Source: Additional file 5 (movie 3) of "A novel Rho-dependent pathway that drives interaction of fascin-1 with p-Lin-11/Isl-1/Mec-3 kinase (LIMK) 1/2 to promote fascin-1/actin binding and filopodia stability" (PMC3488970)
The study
The authors ask whether the small GTPase Rho and its effectors regulate the actin-bundling protein fascin-1, using mouse C2C12 myoblasts and human SW480 colon carcinoma cells on extracellular matrix.

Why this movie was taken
It shows a live SW480 cell on laminin treated with Y27632, an inhibitor of Rho kinases (methods: 10 µmol/l for 30 min before imaging); a companion movie shows a cell without the inhibitor. The cell transiently expresses GFP-fascin-1 (reports fascin-1) and mRFP-lifeact (a peptide that binds F-actin). Confocal time-lapse. Top left: whole cell, two-channel merge, with a box (25 × 25 µm). The other panels enlarge the box: top right, merge; bottom left, GFP-fascin alone; bottom right, RFP-lifeact alone. In the merges GFP appears green and RFP magenta (colours judged from the frames). The paper calls the thin protrusions at the cell edge filopodia. One image every 2 s; printed clock 00:00 to 03:48 (min:s). No scale bar in the frames.

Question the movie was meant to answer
With Rho kinases inhibited, what do the filopodia look like, how do they behave over time, and where are fascin-1 and F-actin within them?

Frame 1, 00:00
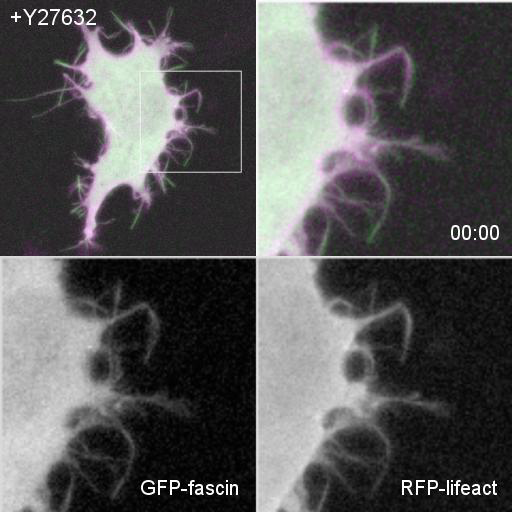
Filopodia on this SW480 carcinoma cell are built around parallel actin filaments, which generally grow at the tip and are drawn rearward from the base. Fascin-1 cross-links such filaments into stiff bundles, binding and releasing within seconds in other cells. Rho kinases normally promote myosin-II contractility and, through LIM kinase, restrain cofilin's severing of actin. Y27632 should weaken both, so the movie probes whether fascin still loads onto filopodial actin and whether the protrusions keep their shape and turnover.

The cell has already been in inhibitor for about 30 minutes, and it still supports many filopodia around its tapered, concave-edged body, so blocking Rho kinases has not abolished them. Several shafts are long and bent: one kinks into a hook, another arcs around a group of finer filaments. That suggests flexible or poorly tensioned bundles, though adhesion or contact between neighbours could also bend them. GFP-fascin and lifeact run together along most shafts; lifeact is relatively stronger at bases and along the cell margin, fascin toward some distal ends, as on the large arc. Movement between channel exposures could exaggerate that offset. The bright body probably reflects mainly thickness and unbundled fascin. Dynamics, and any difference from untreated cells, cannot be judged yet.

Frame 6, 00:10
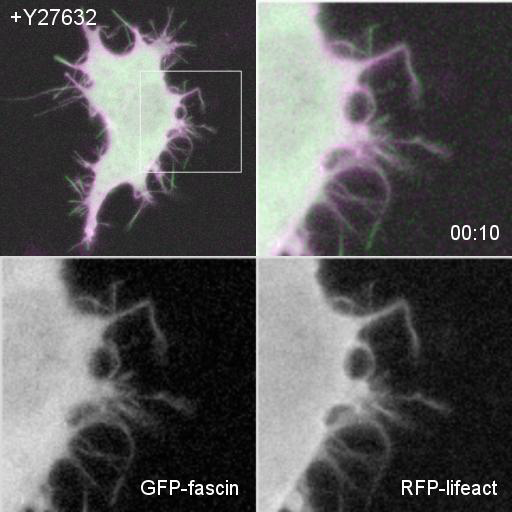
The filopodia are moving mainly by swinging and bending, with little sign yet of growth or shrinkage. In the hooked filopodium, the proximal shaft holds its place while the distal segment swings outward by roughly 1.5-2 µm, keeping about the same length. The curved bend sharpens into a corner that acts like a hinge. Fascin and F-actin both continue through it, so the bundle is not visibly severed there; a local weakness in cross-linking or an adhesion at the corner could explain the pivot.

Beside it, a fan of filopodia several micrometres long becomes visible around the base of the straighter protrusion within about 6 s. That is faster than filopodia usually elongate, so they probably splayed from the shared base or swung into the focal plane. Both probes mark them.

The large arc barely moves, yet its distal end stays relatively fascin-rich, making motion between exposures a less likely explanation there. Thermal motion, fluid drag and residual myosin pulling remain possible drivers.

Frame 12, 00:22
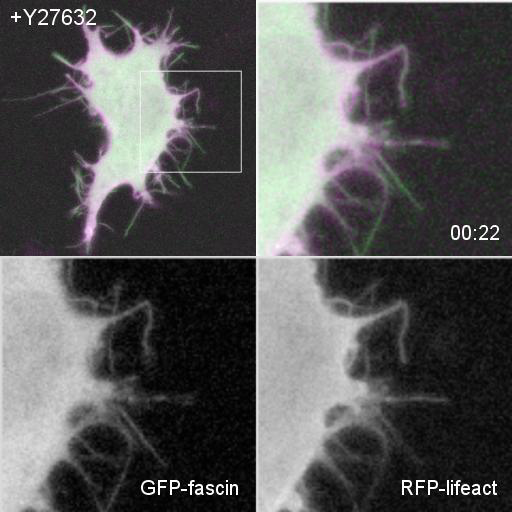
Filopodia are still being reshaped mainly by bending, and a bend in this cell is not a permanent defect. The crooked filopodium beside the fan straightens over roughly 00:18-00:22, its reach little changed, which suggests an elastic bundle relaxing or being pulled out of its bend. The hook differs: its corner persists while the distal segment swings back about 1-1.5 µm toward the cell, supporting a stable hinge with a flexible arm.

The large arc gains a contact. The distal end of a filopodium rooted closer to the cell meets the arc's distal end by 00:16-00:18, and the two hold a V to 00:22. Their ends may stick to each other or to the laminin, or only cross.

The blurred fan gives way to straight filopodia that resolve from about 00:16. The clearest extends about another 0.6-1 µm by 00:22, though swinging into focus could explain this as well as tip assembly. Fascin is prominent along it while lifeact is faint; its straightened neighbour has continuous lifeact and patchier fascin. Bundles may therefore differ in fascin loading, but differences in focus or probe access could contribute.

Beside the margin, the small loop collapses inward and a thin, double-labelled strand appears just outside it, either peeled from the loop or swung into view.

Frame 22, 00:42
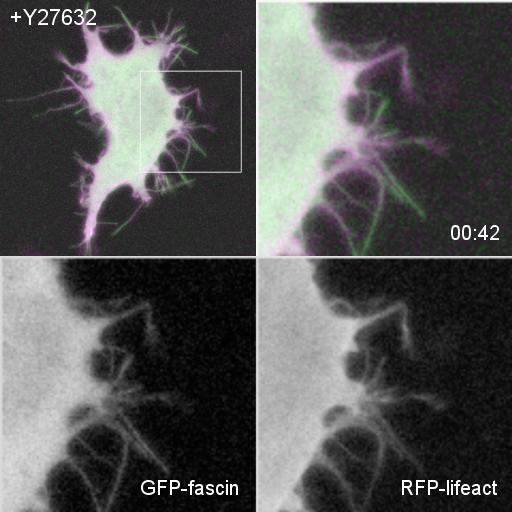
The freely moving filopodia keep swinging back and forth, which suggests bundles being bent by fluctuating forces rather than steadily withdrawn. The hook's arm curls 2-3 µm toward the cell by about 00:32, then swings back out by 00:38-00:42 while its corner stays put. The filopodium that had straightened curves one way by 00:28 and the opposite way by 00:36, so its straightening was a passing state, not a lasting relaxation. Lifeact remains traceable through its bends, so the actin core is not visibly broken.

The fascin-rich pair nearby stays straight, and its longer member reaches perhaps 0.7 µm further, compatible with slow tip assembly. Stiffer bundles or adhesion to laminin could explain this steadiness; the nearly still large arc is also probably held at its ends.

From about 00:32, short filopodia fan out from the shared base. One, about 4 µm long by 00:42, is rich in fascin with weaker lifeact. Whether they grew or swung into focus remains unclear.

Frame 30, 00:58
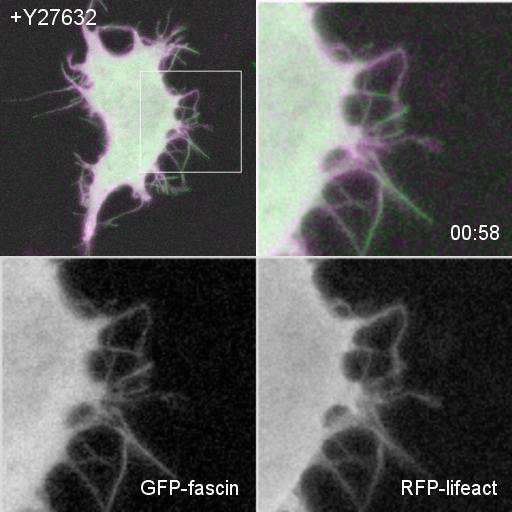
Free filopodia are now swinging into one another, and some stay together. The hook's arm sweeps inward at about 00:50 and meets the distal end of a short fascin-rich filopodium that has tilted outward from the shared base. They still touch or overlap at 00:58. The arm also traces 1 µm or more farther than before, through tip growth or by coming into focus. Its bend remains, now rounder, so the "hinge" looks more like a compliant curve than a fixed corner. Sticking membranes could explain the contact; crossing at different heights could mimic it.

The straight, fascin-rich pair draws together along its length, nearly one shaft by 00:50, though lifeact still shows a forked base. Membrane adhesion probably joins them; whether fascin cross-links the two cores cannot be told. The shaft stays straight and reaches almost 1 µm farther, continuing its slow advance and consistent with tip assembly. Fascin remains prominent distally where lifeact fades, while the wavering neighbour keeps the reverse balance, so loading seems to track straightness here, although focus and adhesion could contribute.

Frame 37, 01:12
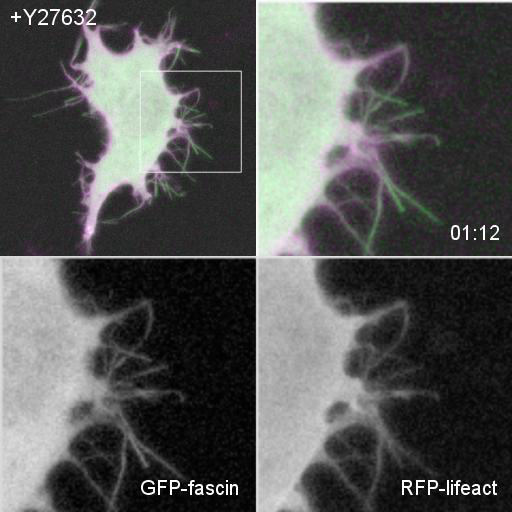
Contacts between these filopodia are proving reversible. The hook's arm separates from the short fascin-rich filopodium by about 01:08, then curls smoothly back toward the shared base. The straight pair also opens: a blurred fan gives way by 01:10 to a second fascin-rich shaft, about 5 µm long, diverging from the longer one. I had favoured membrane adhesion joining that pair; overlap or weak sticking now looks more likely, and lasting fascin cross-links between the cores unlikely. A different filopodium swinging into focus could also produce the fork.

The freed filopodium's tip lies about 1.5 µm farther out, and the long straight shaft reaches about 0.7 µm farther. Tip assembly could do this, though tilting contributes.

The wavering filopodium straightens except for a curled tip, and fascin becomes traceable along it with F-actin. Fascin loading is possible, but both probes sharpen, so focus is the simpler explanation and the proposed link between fascin and straightness remains weak.

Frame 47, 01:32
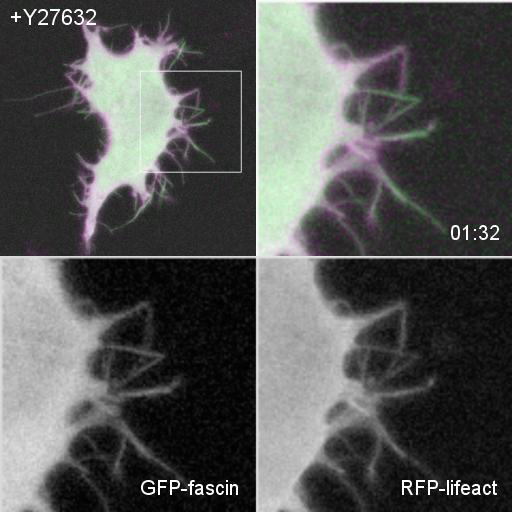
Filopodial contacts are forming and failing, and one failure suggests that this network carries tension despite Rho kinase inhibition. The filopodium that lets go is the large arc, nearly still since the start, whose distal end had met its cellward neighbour's to form a V below the shared base. The V holds until 01:28; by 01:30 the arc's far end has blurred and left its neighbour, and by 01:32 the arc has shortened in projection from about 7-8 to 4-5 µm and kinked, while its partner bows. Such abrupt slackening fits release of a stretched adhesion followed by elastic recoil; actin disassembly would probably be slower, though tilting out of focus could contribute. Lifeact persists in the recoiled stub, so its visible actin core has not dissolved. The long steadiness of the arc therefore probably came from being held at its end.

Two fascin-rich filopodia nearer the hook meet at their tips by about 01:26 and stay together. The hook's arm straightens and its corner sharpens, possibly because the arm catches on one of them.

The straight pair closes again, with its tip about 1 µm farther out. The wavering filopodium's tip flips over as a neighbour aligns with it, so its stronger fascin signal probably reflects overlapping bundles more than new loading.

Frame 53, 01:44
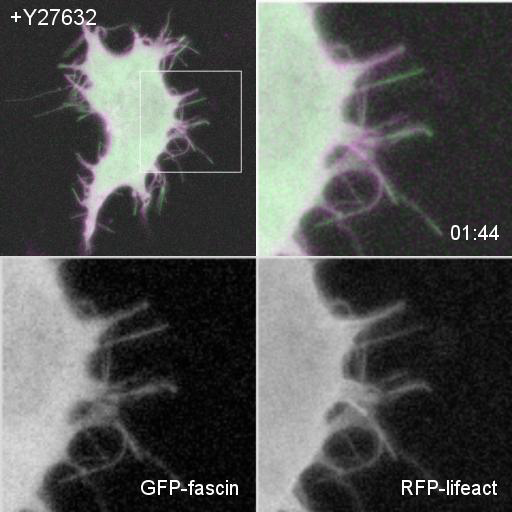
Elastic bending again outpaces growth, as a cluster of entangled filopodia comes apart. The hook's arm reaches across the fascin-rich V until 01:36. By 01:38 the V has opened and the upper partner has sprung straight; it then swings toward the hook's remaining shaft. In the same 2 s the arm vanishes in both channels and does not return, leaving a straight shaft ending at the old corner. Whole-arm disassembly would be implausibly fast, so the arm probably swung out of focus, although breakage at the bend cannot be excluded.

The shortened, kinked filopodium curls toward the cell and by 01:42-01:44 forms a smooth arc roughly 9 µm long, fascin-rich distally where lifeact fades. Its earlier shortening was therefore mostly tilting or curling, weakening my case for recoil of a tensed adhesion. The long straight shaft stops advancing, and a shorter, lifeact-rich filopodium separates from its side, another reversible alignment.

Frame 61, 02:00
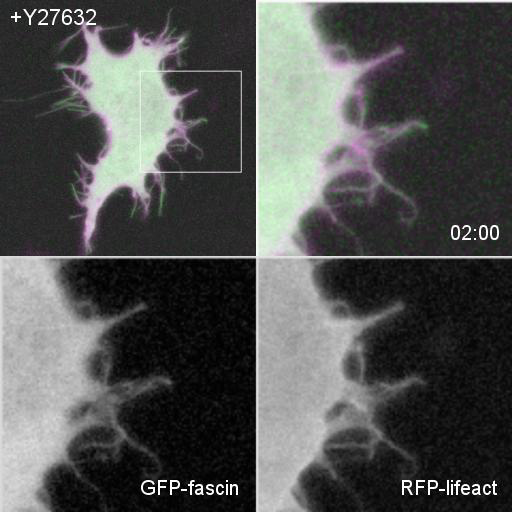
The filopodium that looked most stable now proves flexible. The long shaft that stayed straight while inching outward bends near its tip at about 01:52, and its distal 2-3 µm curls back toward the cell by 01:58-02:00. Fascin and F-actin remain traceable around the curl, so bundled actin evidently bends without obvious unbundling. My idea that its straightness reflected a stiffer, fascin-loaded bundle is weakened; an attachment at or near the tip, now released, would explain both the steadiness and the sudden curl. Its distal fascin excess also lessens, perhaps through focus or overlap with its lifeact-rich neighbour.

The upper fascin-rich filopodium lies beside the hook's remaining shaft until 01:52, pivots away blurred at 01:54, and is gone in both channels by 01:56. Blur before loss favours swinging out of focus over disassembly. The smooth arc narrows, then leaves its path by 02:00; a wavy strand now crosses that space, probably the arc folding inward. The hook's shaft barely moves, and its arm has not returned.

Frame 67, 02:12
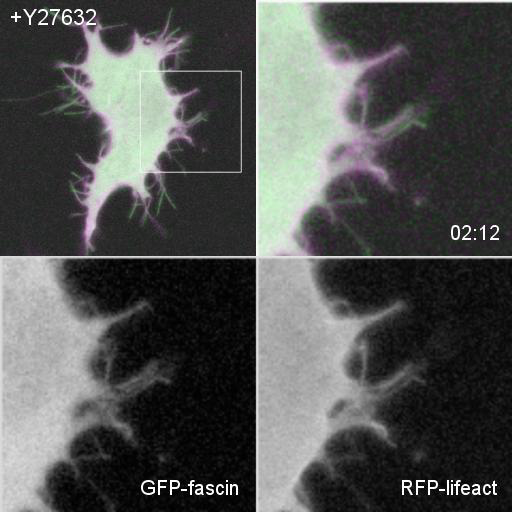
The filopodia keep pivoting in three dimensions with little evidence of assembly or loss. The filopodium with the curled tip partly uncurls by 02:06, blurs along its shaft at 02:08, and by 02:10-02:12 is reduced to a thick stub plus a separate spot about 3 µm beyond it, positive for both fascin and lifeact. The spot lies where the filopodium's tip lay at 02:06-02:08, so the tip has probably stayed put, perhaps attached, while the shaft behind it bowed out of the focal plane; a severed fragment is possible but less likely. Similar tilting could account for the hook's lost arm, which is still missing.

Above it, a blurred fascin-rich filopodium swings into focus, forks from its neighbour by 02:06, then lies nearly parallel to it. Both keep fascin toward their tips while lifeact continues along the shafts, so the distal fascin bias survives repeated movement.

Below the base, the wavy strand gives way to straighter, crossing filopodia in which fascin outweighs lifeact, though overlap prevents tracing which one it became.

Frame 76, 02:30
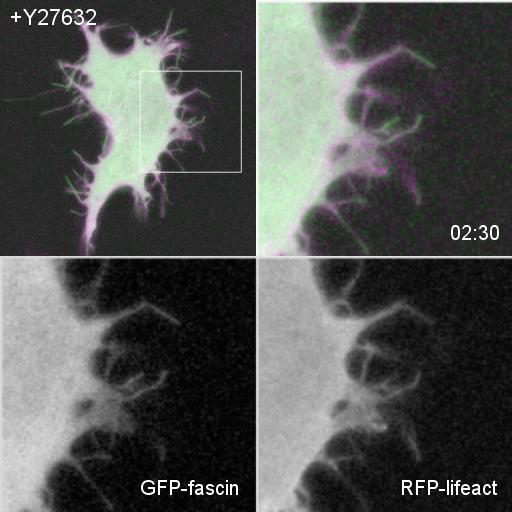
The hook's arm re-forms from the old corner, and it looks more like regrowth than the lost arm swinging back into focus. A faint, drooping extension appears at 02:12-02:14, is straight by 02:20, and advances from about 2.5 µm at 02:18 to 3.9 µm at 02:30, roughly 7 µm/min, a pace that tip assembly could supply. It ends sharply, and relative to lifeact it carries about twice the fascin of the earlier arm, while the shaft behind the corner keeps its old balance. Newly assembled, fascin-loaded actin would explain both. If so, the earlier arm probably broke at the corner or collapsed; slow tilting into focus, or a different filopodium lying along the shaft, remains possible.

Elsewhere, bending still accounts for apparent losses. The detached-looking spot keeps its place to within about 0.2 µm until 02:26, then gives way at 02:30 to a blurred streak, about 2.5-3 µm long and richer in lifeact, that ends at that place. This fits a continuous shaft, held at its tip, tilting into focus better than a severed fragment.

The parallel pair separates: the longer member's tip bends sharply by 02:24, while its fascin-rich neighbour shortens in projection, probably by tilting. Near the small loop, another filopodium swings in blurred, then sharpens and partly straightens.

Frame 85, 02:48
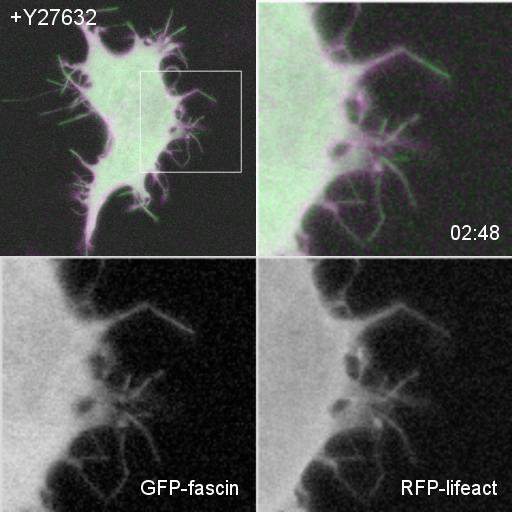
Another contact forms as bent filopodia spring open. A filopodium from the lower edge of the shared base curls cellward into an arc by 02:36-02:40, with its end against the root of a straight neighbour. By 02:42 it has swung open, and at 02:44-02:48 the two meet at their tips, making an angular loop. Fascin and F-actin continue along both sides and through a kink. The fast opening fits release of a bent, elastic bundle; the tips may stick or only overlap.

The lifeact-rich streak sharpens by 02:36 into a filopodium 5-6 µm long, now with traceable fascin, so the earlier spot was very probably part of an intact shaft, not a fragment. Its tip still lies within about half a micrometre of where the spot was, as expected if the tip is stuck there while the shaft flexes.

The hook's arm lengthens from about 3.9 to 5.8 µm while staying sharp and fascin-rich, with weaker lifeact distally. At about 6.5 µm/min, hardly changed from before 02:30, tip assembly is the likelier cause, although flattening into the focal plane could contribute.

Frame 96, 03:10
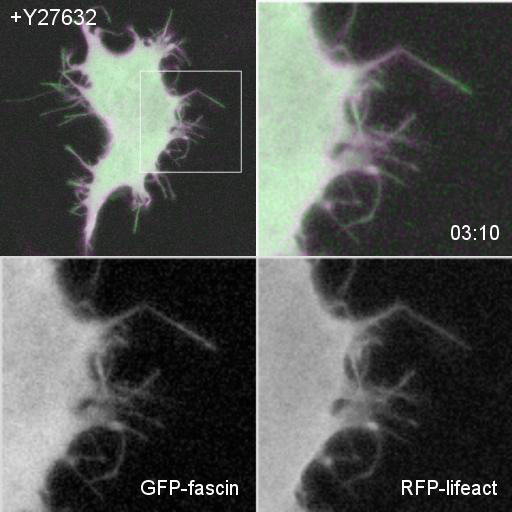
The hook's arm now gives the best evidence so far for sustained filopodial growth despite Rho kinase inhibition. From its fixed corner, the arm lengthens steadily from about 5.8 to 8.1 µm, roughly 6.5 µm/min, staying straight and sharp. The rate has barely changed since 02:18, so progressive tip assembly explains it better than flattening into focus and supports regrowth as the source of the whole new arm. Fascin reaches the advancing end, so it probably joins the bundle as actin extends, while lifeact is weaker but traceable. The corner is not drawn rearward; slow retrograde flow, or filaments sliding past an anchored bend, could explain that.

Elsewhere bending dominates. The angular loop's tip contact opens by 02:50, then its outer filopodium curls inward and by 03:00 its end meets the straight neighbour's side, where it stays until 03:10. The contact may be adhesive or only a crossing. The drooping filopodium nearby, whose tip had kept its place since 02:06, swings outward at 02:50-02:52, consistent with release of an attachment there. A neighbouring tip curls at 03:02 and uncurls by 03:06, without visible bundle loss.

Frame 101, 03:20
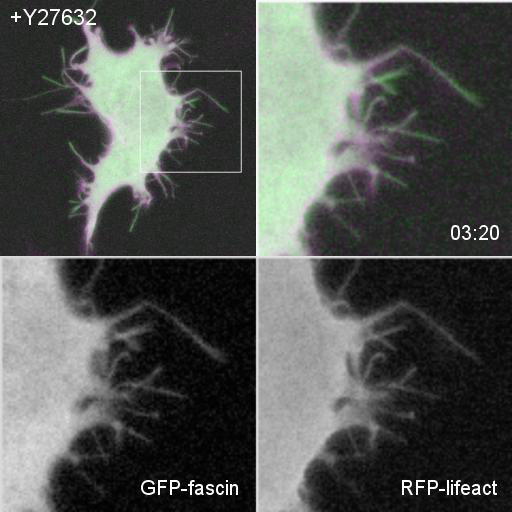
The hook's arm keeps elongating while starting to bend, so tip growth and flexing now act together. From the same corner its reach increases from about 8.1 to 9.5 µm, roughly 8-10 µm/min, with fascin and F-actin both near the advancing end. That is slightly faster than before, and the arm also swings and its tip blurs, so some of the gain may be tilt.

The curled outer filopodium shows that its contact was weak. It leaves the straight neighbour's side at 03:12, swings outward and smooths its kink into a gentle curve by 03:14, as expected of an elastic bundle no longer held. By 03:16 only a stub remains in both channels; leaving the focal plane is likelier than disassembly of several micrometres in 2 s.

Meanwhile a fascin-rich shaft about 5-6 µm long appears abruptly at 03:16, and a blurred fascin-rich patch under the hook sharpens into a fork by 03:18. Both probably swung into view. F-actin is present in each, so bundles remain loaded with fascin under inhibition.

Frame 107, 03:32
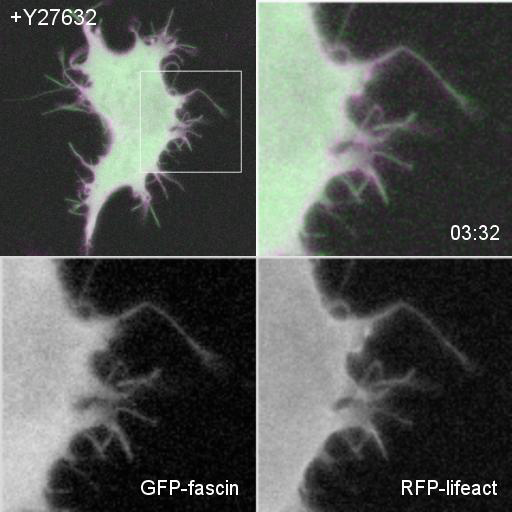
The hook's arm has stopped its steady elongation. From the fixed corner its reach stays near 9.5-10 µm until about 03:28, then the distal end blurs and frays by 03:30-03:32 as the tip whips or tilts out of plane. Tip assembly may have paused or come into balance with rearward flow, though tilt could hide slow growth, just as it may have inflated the previous 10 µm/min. Fascin still reaches the end, so lengthening has slowed without obvious loss of cross-linker.

The other bundles remain flexible. The fork under the hook smears by 03:26 and leaves only lifeact-bright bases at the margin, while the long fascin-rich shaft swings up at 03:22, blurs at 03:24 and is gone by 03:26. Blur before loss again favours defocus.

Below the shared base, a filopodium curls cellward into an arc by 03:26-03:28, and by 03:32 a sharp V of filaments occupies that space, perhaps the same bundle buckled. Beside it, a double-labelled shaft about 4 µm long sharpens from a blur, fascin-rich distally.

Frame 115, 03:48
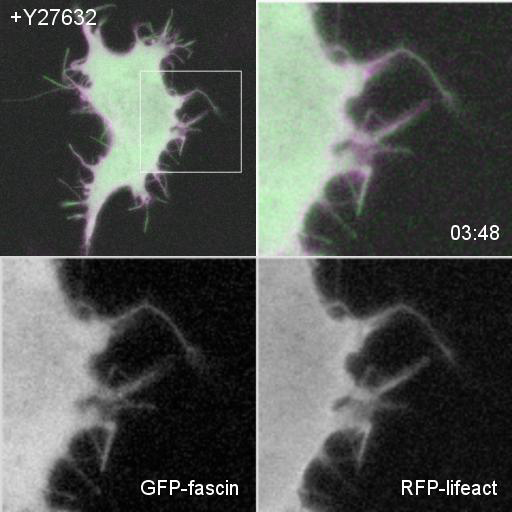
Growth and flexing act together to the end of the movie, and the hook's arm had slowed more than stopped. Once its blurred end sharpens at 03:38-03:42, its reach is nearly 11 µm, about 1 µm beyond the earlier plateau, so tilt had probably hidden modest tip assembly. The arm then bends cellward and its end blurs, cutting its visible reach to about 8 µm by 03:48; shortening that abrupt is more likely tilt than disassembly.

The filopodium above the shared base gains a drooping distal segment from blur by 03:38, arches, then straightens by 03:46, as an elastic bundle would. Lifeact marks its outer end more strongly than fascin, so distal fascin enrichment is not universal. The lower, fascin-tipped shaft swings cellward while staying straight.

Over nearly 4 min, the inhibited cell has kept filopodia containing both fascin and F-actin, long, often bent and highly mobile. Whether untreated filopodia are stiffer requires the companion movie.

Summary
Filopodia are actin bundles cross-linked by fascin and generally lengthened by assembly at their tips; Rho kinases normally promote myosin-II contraction and restrain cofilin. With these kinases inhibited, this SW480 cell holds its overall shape and keeps many filopodia throughout. At 00:00 several are already long, hooked or arched. They mainly swing, bend, straighten and touch reversibly: the hook's arm meets a neighbour at 00:50-00:58 and separates by 01:08, the large arc holds a neighbour's end from about 00:16 to 01:28 and then lets go, and a long straight shaft, after advancing about 3 µm/min, curls by 02:00. Many apparent losses follow blurring, so they probably reflect bundles leaving the focal plane. The hook's arm is different: it vanishes within 2 s at 01:38, and from about 02:14 a new, more fascin-rich arm extends from the same corner at a steady 6-7 µm/min, reaching about 4 µm at 02:30, 6 µm at 02:48, 8 µm at 03:10 and nearly 11 µm by 03:42, before its end bends and blurs. That is best read as regrowth. Both probes mark the bundles through their bending, so bending does not visibly dismantle the actin cores.

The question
The movie answers partly. Filopodia under Y27632 are numerous, often long, thin and bent, and they swing, curl, touch and sometimes extend (00:00, 00:58, 02:00, 02:48). Fascin-1 and F-actin share most shafts, including bent regions. Fascin is often relatively stronger distally and lifeact toward bases and the cell margin (hook's arm, 02:48; lower shaft, 03:48), but one filopodium at 03:46-03:48 shows stronger lifeact distally. Fascin therefore still associates with filopodial actin. In the untreated companion cell most filopodia are straighter spikes from a spread edge, with distal fascin as well; in another movie one lifeact cell has short, mostly straight filopodia before Y27632 and longer, often curved ones after it. This supports an effect on filopodial shape, but with one cell each it cannot show how fascin loading, stiffness or turnover changed. Defocus also limits measurements of growth and retraction.

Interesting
1. The hook's corner stays within about 0.3 µm from 00:00 to 03:48 while its arm swings, is lost and regrows. An adhesion may anchor the bundle there, or retrograde flow may be slow: in HeLa cells Y27632 nearly stopped rearward movement inside filopodia and weakened their adhesion (PMC6689027). I am confident of the position, unsure of the cause. Test: image an adhesion marker such as talin, and track photobleached marks on actin.

2. Fascin and lifeact balance often differs along one bundle, and the regrown arm has about twice the fascin-to-lifeact ratio of the old one. Newer distal actin may bind more fascin, or the probes may compete; chromatic focus or exposure offset could mimic this. Confidence is moderate in the pattern, low in the mechanism. Test: calibrated simultaneous imaging, swapped fluorophores, phalloidin staining and photobleaching recovery along the shaft.

3. Bundles bend sharply and straighten within seconds without visible loss of fascin, suggesting elastic, weakly attached shafts. In neuronal growth cones, filopodia bend where fascin-linked actin gives way to cofilin-decorated actin at the base (PMC9068697), and Y27632 could raise cofilin activity; but the old arm showed no fascin step at its corner, and cofilin is not imaged here. Confidence is moderate for elasticity, low for the drivers (thermal motion, fluid or residual myosin). Test: fast volumetric imaging with labelled cofilin, blebbistatin, controlled flow and comparison with untreated or fascin-depleted cells.

